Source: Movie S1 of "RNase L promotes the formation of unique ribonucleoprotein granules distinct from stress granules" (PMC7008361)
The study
The authors transfect human cells with poly(I·C), a synthetic double-stranded RNA that activates the antiviral enzymes RNase L and PKR, and study the cytoplasmic RNA-protein granules in these cells.

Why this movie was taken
To follow two kinds of granule live in the same cells. U-2 OS cells stably express GFP–G3BP1 (marker of stress granules and of small foci called RNase L–dependent bodies) and mRFP-DCP1 (marker of P-bodies), and were transfected with poly(I·C). Green is presumably GFP–G3BP1 and red mRFP-DCP1; the frames do not label the colours. Single panel, live spinning-disk confocal imaging. The printed clock runs from 0 to 2400 s over 241 frames, about 10 s apart. Time since transfection is not stated; no scale bar is visible.

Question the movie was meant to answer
How do the green and red foci behave over time, individually and relative to each other?

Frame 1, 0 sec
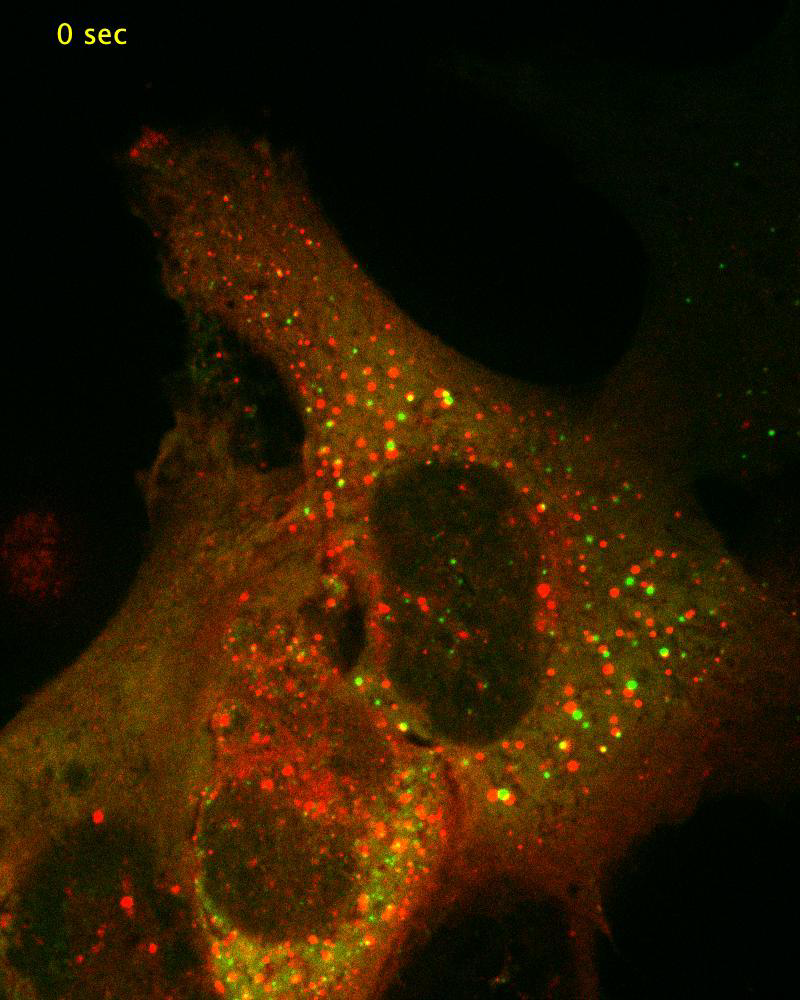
These human U-2 OS cells are responding to poly(I·C), which mimics viral double-stranded RNA. From other work, double-stranded RNA activates PKR, which phosphorylates eIF2α and blocks translation initiation, and it drives synthesis of 2-5A, which switches on RNase L to cut RNA throughout the cytoplasm. Untranslated mRNAs normally condense with G3BP1 into large, irregular stress granules; when RNase L destroys most mRNA, G3BP1 instead gathers in small, round RNase L–dependent bodies. P-bodies, marked by DCP1, a cofactor of mRNA decapping, are separate condensates present even in unstressed cells. The movie can test whether the two kinds stay separate, dock or fuse.

The large central cell already holds many small, round G3BP1 foci scattered among numerous DCP1 foci, with no large stress granules, so RNase L is probably already active there. Most foci of the two kinds are distinct, but some touch: below the nucleus, one G3BP1 body sits between two P-bodies, each keeping its own marker. Whether this is stable docking or chance contact, one frame cannot say. The cells differ: the lower-left neighbour keeps its G3BP1 mostly diffuse with only a few P-bodies, perhaps not activated, whereas the compact cell beside it is crowded with both markers, whose overlap there could partly reflect thickness.

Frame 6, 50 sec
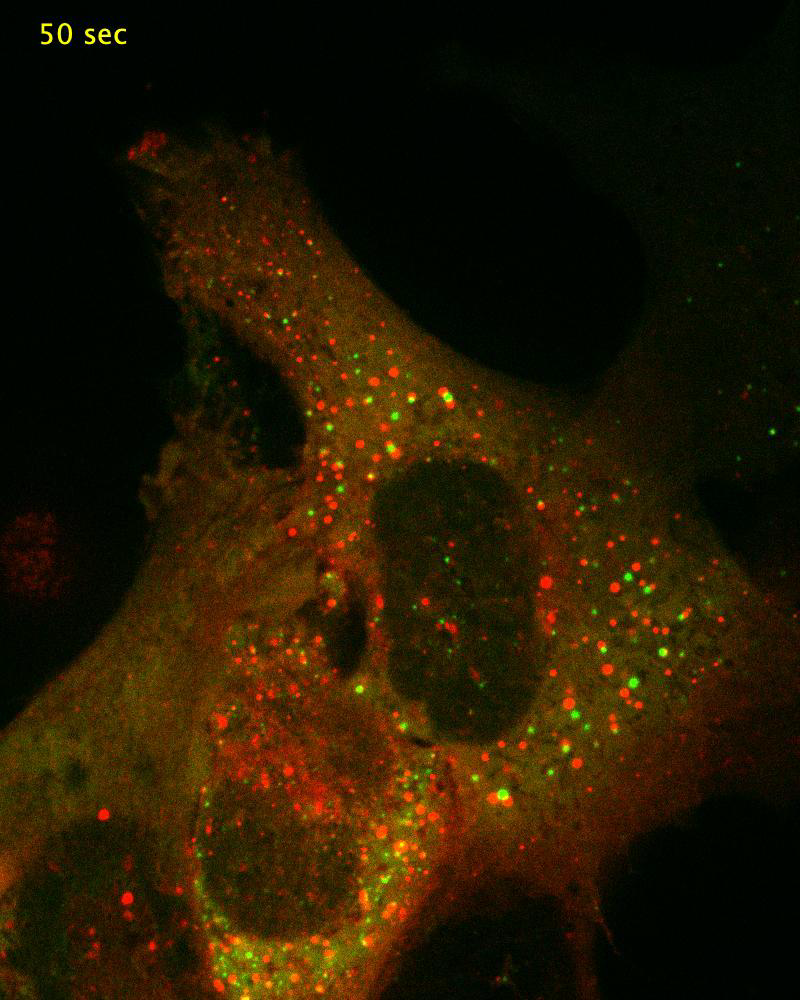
The G3BP1 bodies and P-bodies now look like separate condensates that can stay attached for at least tens of seconds. The G3BP1 body below the large nucleus keeps its P-body partners throughout these 50 s, and the contact just above the nucleus also persists, with each side retaining its own marker. Not every contact holds: to the right of the nucleus's lower end, a G3BP1 body docked on a large P-body until about 40 s has just come away from it. Chance collisions would more often separate as neighbouring foci jostle, so adhesion, perhaps through shared RNA or proteins at the interface, becomes more likely. Slow diffusion in crowded cytoplasm could still hold neighbours together, however.

Most other foci shift only slightly, as expected for condensates confined by cytoskeleton and organelles. The foci within the nuclear outline rearrange more. Because P-bodies are cytoplasmic, these probably lie in a nuclear fold or in cytoplasm above or below the nucleus. No clear fusion or assembly of large stress granules is visible, and the lower-left neighbour still keeps G3BP1 mostly diffuse.

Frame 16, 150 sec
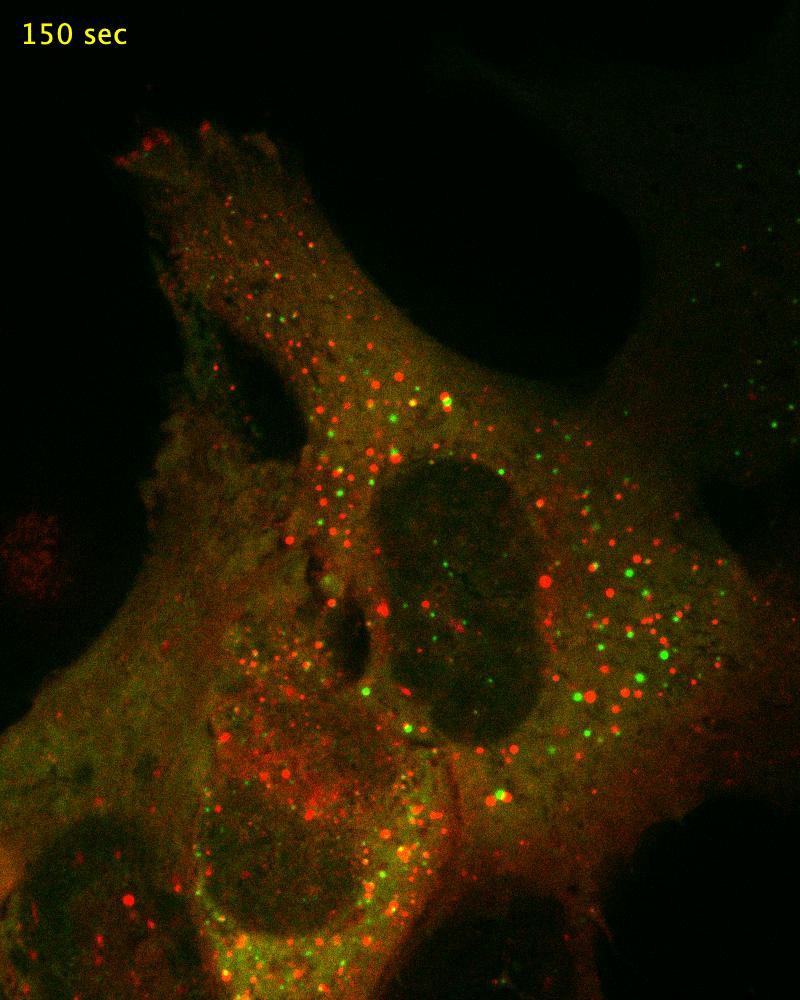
The RNase L–dependent bodies and P-bodies keep their separate identities while many hold on to each other. The G3BP1 body below the large nucleus has now stayed between its two P-body partners for 150 s, although their spacing and angles shift slightly, with no mixing of markers. A G3BP1 body above the nucleus is likewise held between two P-bodies. Holding together through that jostling strengthens the case for adhesion between immiscible condensates, each probably kept distinct by its own proteins and RNAs. To the right of the nucleus's lower end, the G3BP1 body that parted from its large P-body at about 50 s stayed nearby and has docked again since about 120 s, so a released partner can be recaptured.

At the notch in the nucleus's lower left, two bright G3BP1 bodies keep nearly constant brightness, so neither is visibly growing. One sits close to a P-body from about 80 s onward. In the lower-left neighbour, a P-body fades only near the end, so it probably left focus rather than dissolved. Large stress granules still have not formed.

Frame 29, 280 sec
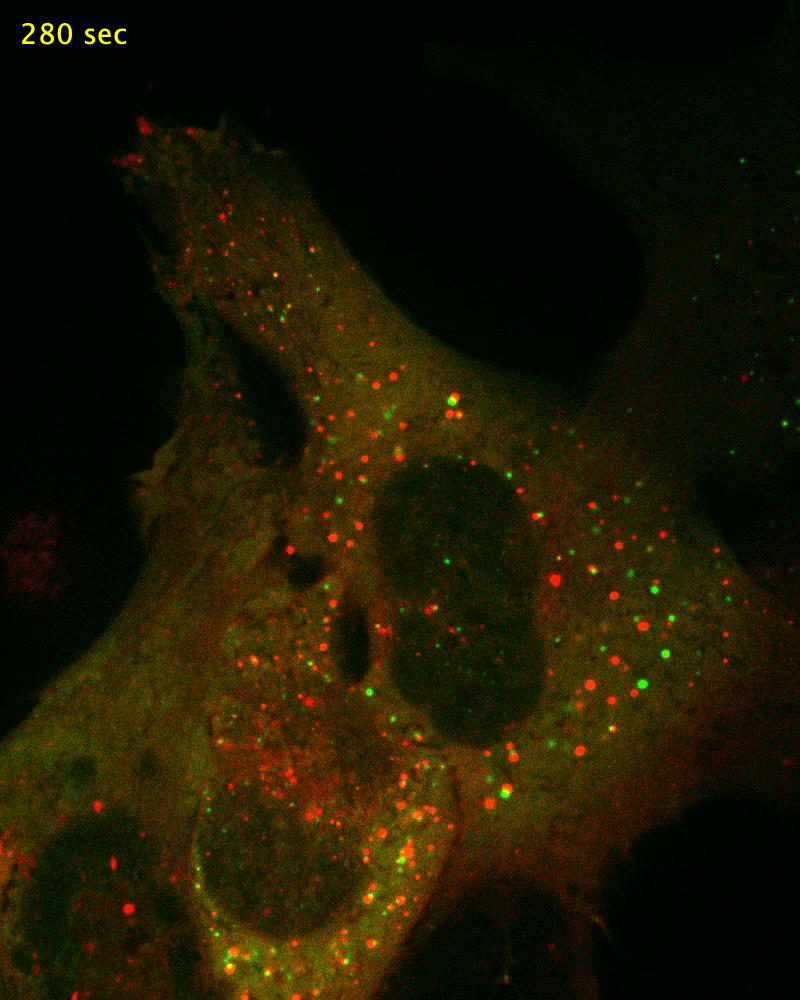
The contacts between RNase L–dependent bodies and P-bodies can open, but usually only in part. The G3BP1 body below the large nucleus has lost one of its two P-body partners: a gap opens from about 210 s, while the other P-body swings around its surface but stays attached. The trio above the nucleus does the same, with one P-body drifting off at about 230–240 s and returning close to the group by 280 s, while the second never lets go. Such partial release suggests adhesion that jostling can sometimes break, so the earlier picture of stably held trios was too strong. The pair to the right of the nucleus's lower end separates again from about 170 s.

From about 220 s, P-bodies within the nuclear outline cluster in a short row near its left edge, roughly level with a faint crease, which favours a cytoplasm-filled fold. I see no clear mixing of markers and no large stress granules, so translation arrest is still not producing typical stress granules here.

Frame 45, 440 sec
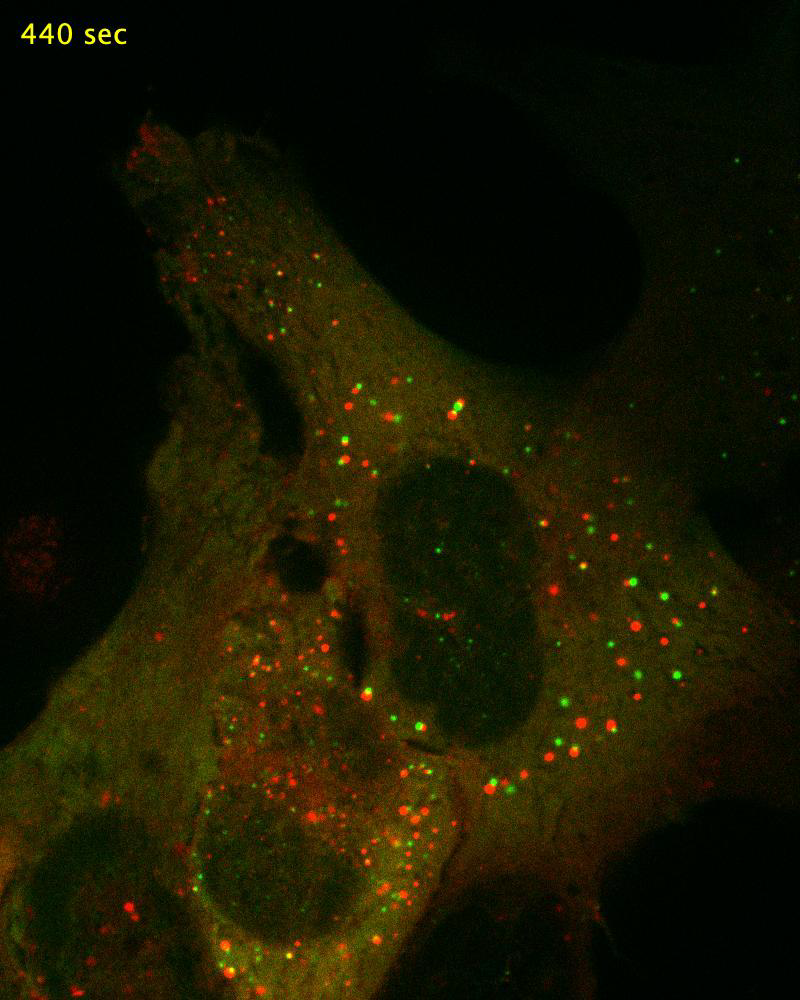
The RNase L–dependent bodies recapture P-body partners that had drifted away. Below the large nucleus, the G3BP1 body never lets go of its remaining P-body: the pair drifts back beside the released P-body by about 390 s, and by 440 s a second G3BP1 body has docked on that P-body. Above the nucleus, the P-body lost at about 240 s touches the group again by 290–300 s, restoring a G3BP1 body held between two P-bodies. At the nuclear notch, a P-body meets the upper G3BP1 body at about 300 s; the pair blurs around 340–380 s, probably a focus change, and is sharply side by side from 400 s. About 40% of G3BP1 bodies touch a P-body, several times the share expected by chance and much as before.

Adhesion at the surface without mixing explains this best: motion brings bodies together, and the bonds hold many of them. Where markers overlap at the notch, stacking in depth is more likely than fusion, because both sides reappear separately. Fewer P-bodies are visible left of the nucleus, but a focal shift could cause that as easily as coalescence or loss. Large stress granules remain absent.

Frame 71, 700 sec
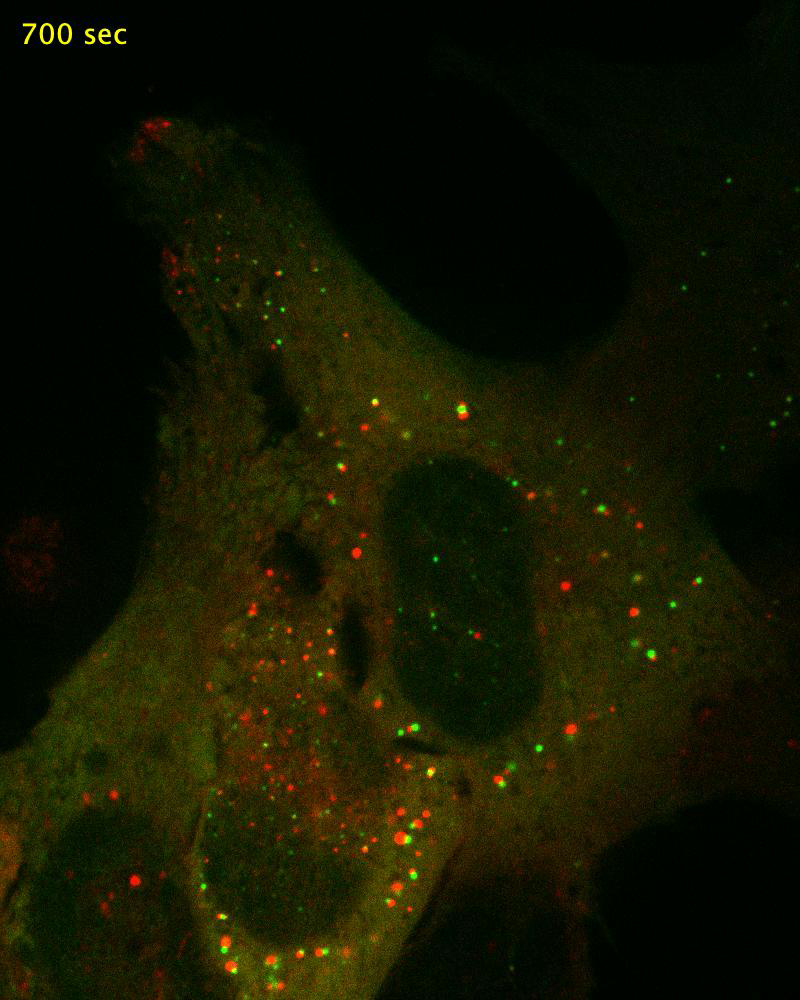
The RNase L–dependent bodies and P-bodies stay docked without blending, and several contacts now last for minutes. Above the large nucleus, a G3BP1 body stays attached to P-bodies throughout these 260 s, mostly between two of them; one partner opens a gap at about 460 s but is back by 490 s. Below the nucleus, the doublet formed by 440 s holds to 700 s while its halves turn. At the nuclear notch, the pair swings between side-by-side and overlapping views, and by 680–700 s its G3BP1 half is blurred and dim while the P-body stays clear, so it has probably tilted out of focus. New doublets persist in the compact cell, where a large P-body carries a G3BP1 body on its flank.

Fewer foci of both kinds are visible around the large nucleus, most clearly on its right. Coalescence or dissolution could contribute, but I cannot trace mergers; blurred foci and the changed nuclear outline suggest that focal drift explains at least part of the loss. The mRFP signal has also bleached to roughly half, although the larger P-bodies should still be detectable. The P-body row over the nucleus breaks up by about 530 s, so it was a transient grouping. Large stress granules remain absent, consistent with continued mRNA depletion.

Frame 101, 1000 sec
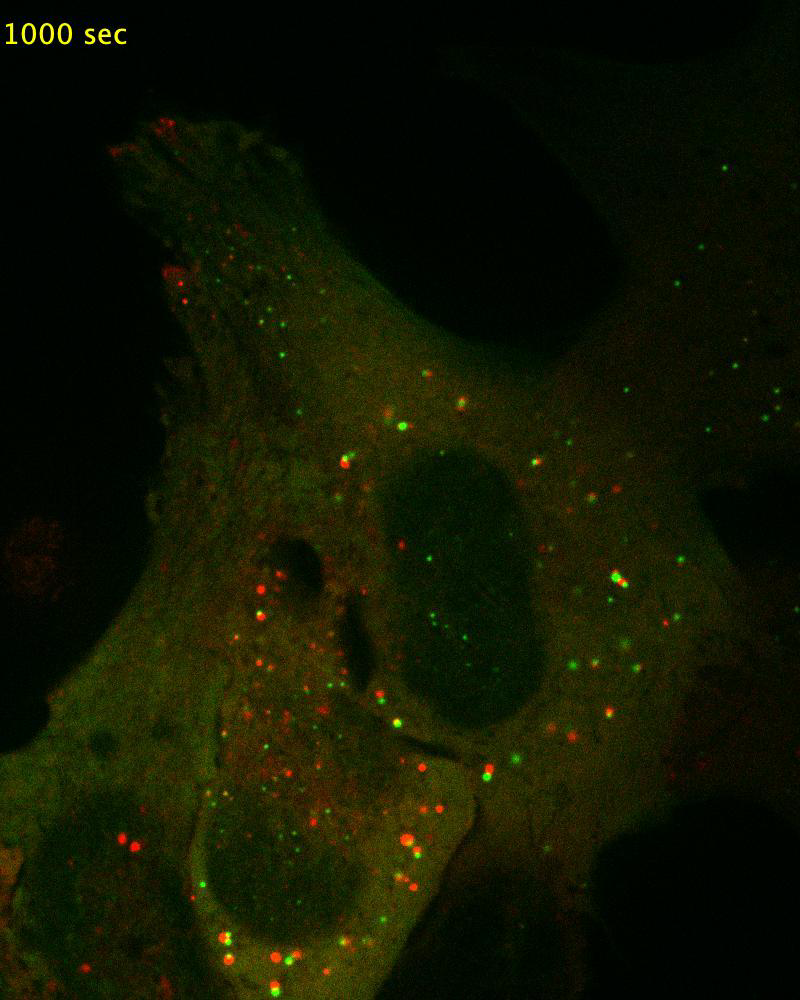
The RNase L–dependent bodies and P-bodies keep docking without mixing, and some contacts outlast repeated jostling. Below the large nucleus, a G3BP1–DCP1 doublet stays together for all 300 s while its two halves swing around each other, as if held by a flexible, adhesive surface. At the nuclear notch, the P-body's G3BP1 partner is sharp again by about 740 s, so its loss at 700 s was probably a move out of focus. To the right of the nucleus, a mixed chain forms by 830–840 s, with a P-body between a large and a small G3BP1 body, and is still together at 1000 s.

Contact between like bodies can end differently. Just beside the notch, a small and a larger G3BP1 body touch at about 800–810 s, appear as one elongated body at 820–830 s and one round, larger body by 850 s, and no separate small body returns. Coalescence is the most likely reading, and the P-body on its flank is not absorbed. In the lower-left neighbour, by contrast, two P-bodies sit side by side from about 970 s but remain distinct.

Small P-bodies thin out around the compact cell; coalescence, dissolution or focal drift could each explain it, and mRFP has bleached to about 40% of its starting signal. No large stress granules form.

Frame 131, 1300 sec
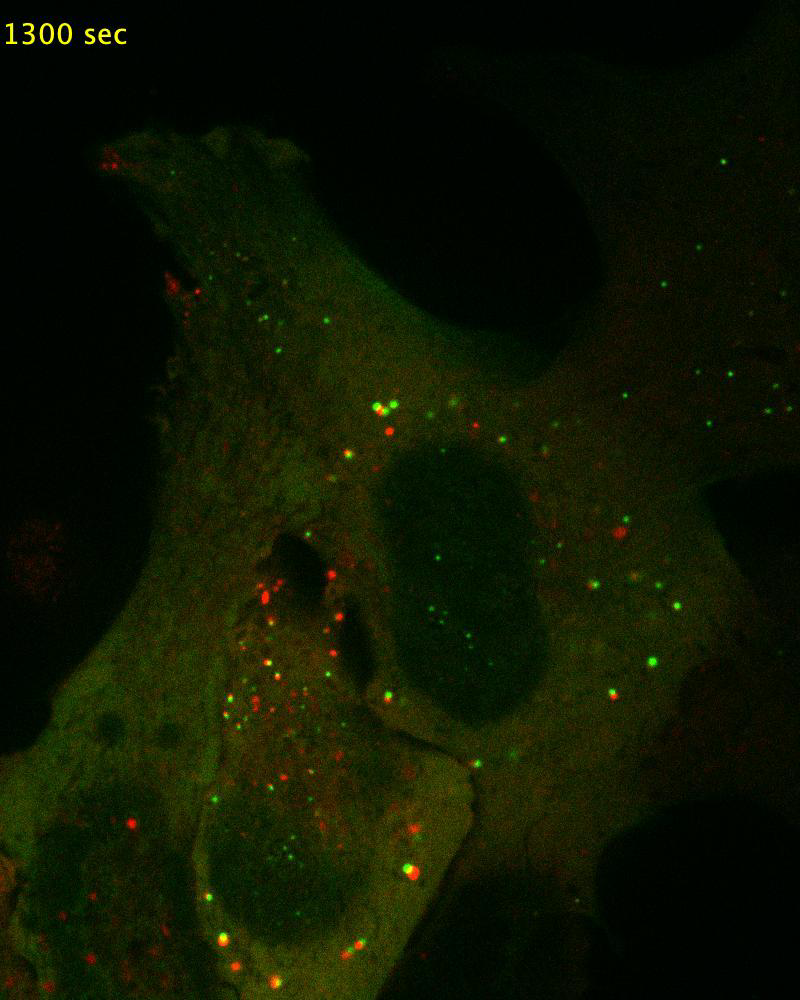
The RNase L–dependent bodies hold P-bodies for a long time, and contact between like bodies does not always end in fusion. Above the large nucleus, a cluster gathers by 1120–1140 s in which G3BP1 bodies and a P-body stay distinguishable to 1300 s. To the right of the nucleus, the mixed chain loses its small end body from view at about 1110 s, while the large G3BP1 body still shows DCP1 at its side, so only part of the group is lost and focus could explain that. The doublet below the nucleus holds for all 300 s, dimming briefly at about 1260 s and visible again by 1280 s, still pivoting.

In the lower-left neighbour, the paired P-bodies touch at about 1090 s, part, approach again near 1120–1150 s, and then one moves away from about 1160 s. They met repeatedly for some three minutes without merging, so their surfaces do not fuse on contact.

Small G3BP1 foci within the large nuclear outline largely keep their arrangement for 300 s, while cytoplasmic bodies rearrange. They are probably tethered or confined, in the nucleus or a fold; one optical section cannot tell which. No large stress granules form.

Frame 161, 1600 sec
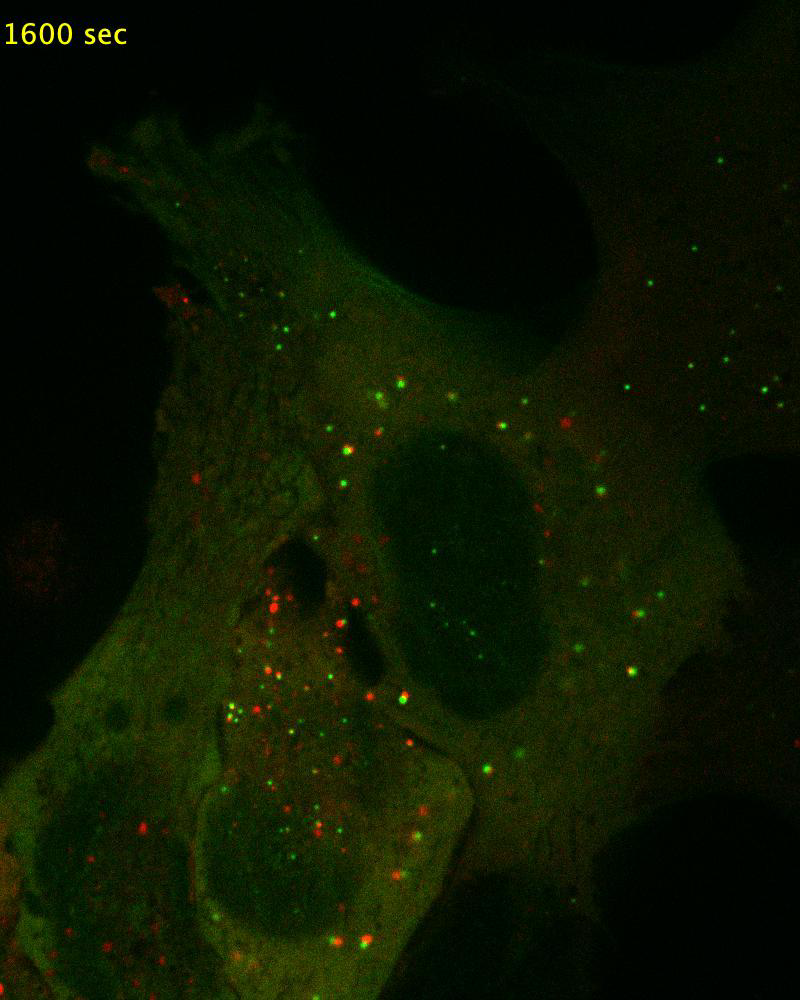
The RNase L–dependent bodies and P-bodies keep their docks while changing orientation, without visibly blending. At the lower-left edge of the large nucleus, a G3BP1–DCP1 doublet stays together for all 300 s while its halves swing to roughly opposite positions, and from about 1340 to 1440 s a second G3BP1 body comes close without staying. Adhesion at a mobile interface explains this better than a rigid link or fusion. Below the nucleus, another doublet remains recognisable through this interval. In the cluster above the nucleus, one G3BP1 body leaves at about 1440 s, while two others, with DCP1 signal against them, blur and then reappear still adjacent at about 1600 s.

The G3BP1 foci within the large nuclear outline shift slightly with the nucleus while largely keeping their spacing, and lack obvious DCP1 signal. That favours foci in the nucleus, perhaps held by chromatin or nuclear RNA, though attachment to its surface remains possible.

In the compact cell, the large doublet on its right side vanishes by 1350 s, more probably through focal loss than dissolution. No large stress granules form.

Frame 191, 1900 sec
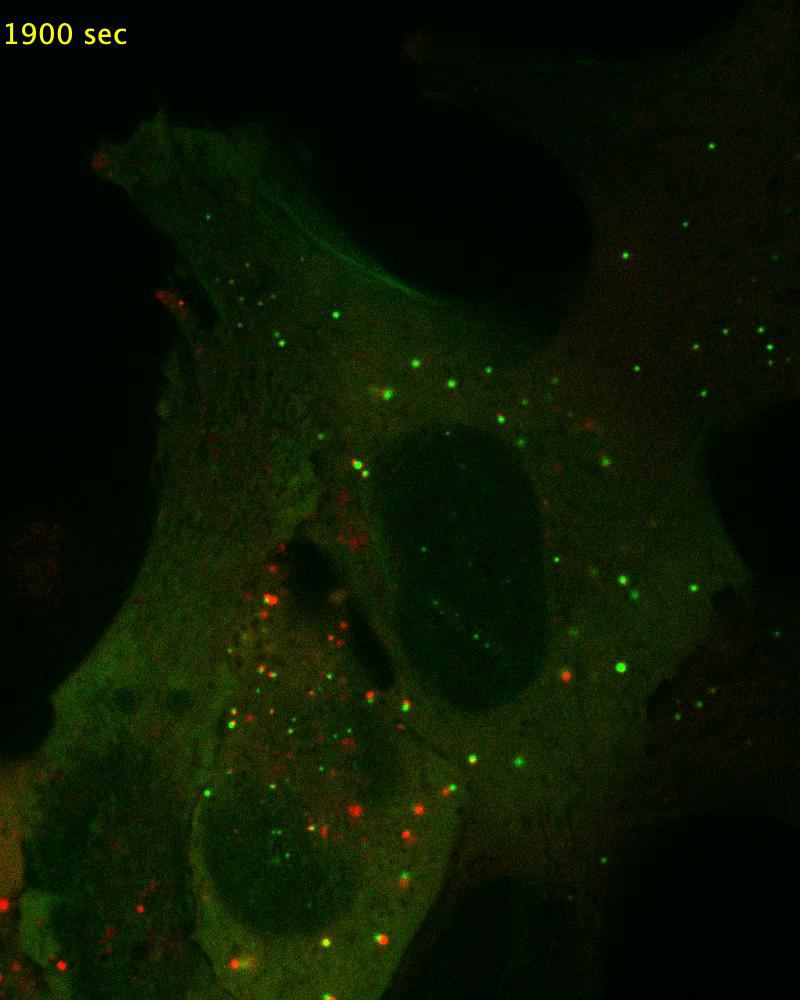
The RNase L–dependent bodies continue to grip P-bodies at their surfaces, but do not depend on them to persist. At the lower-left edge of the large nucleus, the G3BP1–DCP1 doublet has now held for 600 s, changing orientation and overlapping for much of 1700–1800 s before its markers appear side by side again. That again looks like rotation or stacking, not mixing. The doublet below the nucleus still shows both markers until near the end. A similar pair near the upper right edge of the compact cell holds from about 1640 s, and in the same cell a large P-body gains a G3BP1 body on its side at about 1840–1880 s. To the right of the large nucleus, by contrast, bright G3BP1 bodies now lack obvious DCP1 partners, so contact is probably optional for their maintenance.

Within the large nuclear outline, the lowest G3BP1 focus moves near its neighbour by 1800 s, yet the two remain distinct at 1900 s. Local confinement therefore fits better than rigid tethering.

P-bodies thin out in the upper compact cell, possibly through focal change. No large stress granules form.

